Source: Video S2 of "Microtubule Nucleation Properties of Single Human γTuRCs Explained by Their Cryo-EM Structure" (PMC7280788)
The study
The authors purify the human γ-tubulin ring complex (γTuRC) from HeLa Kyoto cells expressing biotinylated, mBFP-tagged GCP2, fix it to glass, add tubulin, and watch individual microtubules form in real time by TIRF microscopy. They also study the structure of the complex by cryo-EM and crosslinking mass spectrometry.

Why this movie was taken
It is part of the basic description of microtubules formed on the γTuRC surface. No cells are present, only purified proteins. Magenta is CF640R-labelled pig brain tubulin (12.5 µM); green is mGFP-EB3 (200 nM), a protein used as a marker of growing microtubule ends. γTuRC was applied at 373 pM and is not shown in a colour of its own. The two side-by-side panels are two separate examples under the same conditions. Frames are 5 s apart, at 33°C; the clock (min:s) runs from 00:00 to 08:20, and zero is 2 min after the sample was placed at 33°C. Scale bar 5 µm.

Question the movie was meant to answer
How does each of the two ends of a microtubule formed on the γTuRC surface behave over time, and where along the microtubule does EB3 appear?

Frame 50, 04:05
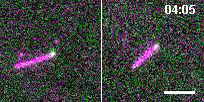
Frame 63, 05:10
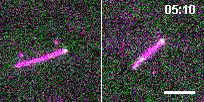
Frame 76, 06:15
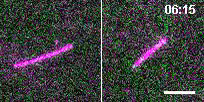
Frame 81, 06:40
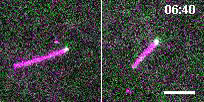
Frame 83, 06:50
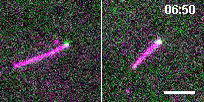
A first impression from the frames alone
Oldest lattice keeps weak, lasting EB3 far from any growing end. Seen: around 04:05 to 05:10 the oldest stretch carries more EB3 on average than the lattice beyond it. A bright patch lies about a quarter of the way along at 05:00 and 05:10, and a weaker one 1.5 to 2 µm from the birth site recurs around 06:50 to 07:10. Tubulin is not higher there, and the first microtubule shows no such zone. Established: EB3 normally leaves lattice as it matures after GTP hydrolysis and phosphate release. Inference: this stretch may have a different protofilament number or seam, retained GTP-like tubulin, defects repaired by new tubulin, or a lattice altered by the γTuRC template. A difference in height above the glass is less likely because tubulin does not rise with EB3.

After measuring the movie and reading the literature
One microtubule's oldest stretch keeps extra EB3
On one of the two filmed microtubules, the first 2.2 micrometres built at the anchored end hold about 1.7 times more of the growing-end marker EB3 than the next stretch of lattice for at least five minutes; why is untested.

What cannot be settled comes first: lattice structure and nucleotide state were not measured, no other movie shows EB3, and the zone is present on 1 of 2 microtubules. The cause is untested.

EB3 normally marks the freshly added end of a microtubule and leaves as the lattice matures. The first reader claimed that the oldest part of the second microtubule keeps EB3. It does.

I unrolled both shafts into lattice coordinates, following the second as it swung around its anchor. Over frames 40-101, EB3 on its first 2.1 µm exceeds that on the next stretch by 14.1±1.6 grey levels, in 87% of 52 frames. Relative to the mean comet signal (84), the zone holds about 40% and the lattice beyond about 25%; the first microtubule's lattice lies at about 20-27%. The edge is sharp, at 2.18 µm (2.02-2.34), and the excess remains more than four minutes after the tip has passed, against lattice of equal age. The zone is uneven, and its middle slowly fades.

Obvious artefacts fail. The signal stays on the axis when the shaft swings by 13°. Tubulin is slightly lower there, excluding a bundled filament and colour leakage. Off-axis tracks show contrast of -1.0 to +4.3.

The edge lies near where this microtubule stuttered and was rescued from its first shrinkage, at 2.33 µm. That is one event, and three results speak against a rule. The second rescue does not mark an edge. The first microtubule stuttered at a similar length, but its EB3 changes there in the opposite direction. Tip dwell time does not predict later EB3. I therefore keep the link only as a suggestion.

The paper says EB3 decorated only growing ends. Yet 1 of 3 kymographs in its Fig. 2E shows, unremarked, a pale band 1-2 µm from the anchor for about five minutes, apparently on another microtubule (by eye). So the behaviour is occasional, not a fixed effect of the γTuRC cap.

The nearest opened paper describes drug-marked zones of probably incomplete lattice that begin at faltering tips, end abruptly and coincide with rescue sites. Another shows EB1 on GTP-tubulin newly built into damaged lattice. What is left as new is a long EB3-rich zone on a γTuRC-grown microtubule with neither drug nor severing enzyme. A structural variant is my preferred cause (about 45%), with retained or repaired GTP-like tubulin the main rival (about 30%). Verdict: a real, modestly interesting new case of a known kind, on one measured microtubule.

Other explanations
1. Retained or repaired GTP-like tubulin, about 30%. For: EB1 is recruited by GTP-tubulin newly built in at damage sites, not by damage alone (PMC13229199); slow fall of EB3 at 0.3-1.2 µm. Against: about 5 min over 2 µm would need slow hydrolysis or repeated repair. Untested.
2. γTuRC imposes altered lattice near the cap, about 5%. Against: absent on MT1 and not evident in 2 of 3 Fig. 2E kymographs.
3. Height above glass (488 nm field is shallower, so EB3/tubulin falls with height), about 7%. For: zone is next to the anchor; tubulin is not a perfect height gauge. Against: non-monotonic profile, sharp edge, tubulin trend opposite.
4. EB3 on glass or uneven illumination, about 3%. Against: swing test on MT2.
5. Bundled second microtubule, about 2%. Against: tubulin not raised; 4% saturation cannot hide a doubling.
6. Codec leakage from tubulin, about 2%. Against: tubulin lower in the zone.
7. Comet tail, about 1%. Against: age-matched comparison.
Remainder (about 5%): unlisted causes.

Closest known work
Nearest: PMC8713758 (opened): drug-binding lattice zones up to several µm that start at faltering, EB3-poor tips, stop abruptly and coincide with stable rescue sites; linked to incomplete tubes and protofilament mismatch. Same geometry; differs: a stabilising drug marks and causes the zone, no γTuRC.
PMC13229199 (opened): EB1 islands at spastin damage refilled with GTP-tubulin, lifetime set by hydrolysis. Same: EB on old lattice. Differs: enzyme damage, puncta.
PMC2761489 (opened): EB1 prefers GMPCPP to GDP lattice.
PMC11099078 (opened): protofilament mismatch at a γTuRC-capped end by cryo-EM; no EB in the passages read.
PMC10940162 (opened): γTuRC nucleation with EB3; passages read report no lattice zone.
PMC7280784 (opened; no EB3 match).
Abstracts only: PMC3260198 (GMPCPP islands promote rescue); PMC10883673, PMC6742484 (EB1 binds edges or open lattice).
Left as new: a micrometre-long EB3-rich zone on a γTuRC-grown microtubule without added drug or severing enzyme, n=1 measured.

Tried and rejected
Rejected as causes of the MT2 zone: camera-fixed spot (swing test), codec leakage, tubulin saturation, off-axis background (one of four tracks gave +4.3, too small), bundling, comet tail. Tip dwell time as predictor of later EB3: no correlation. General rule that rescue points bound EB3-rich lattice: contradicted by MT2's second rescue. General rule that a stutter leaves EB3-rich lattice behind: contradicted by MT1. "First microtubule shows no such zone" holds for the zone, not for patches. Tip fits at frames 17 and 20 are poor; the first fit script failed and was rerun. Panels differ in display gain, so only within-microtubule or comet-normalised comparisons are used.

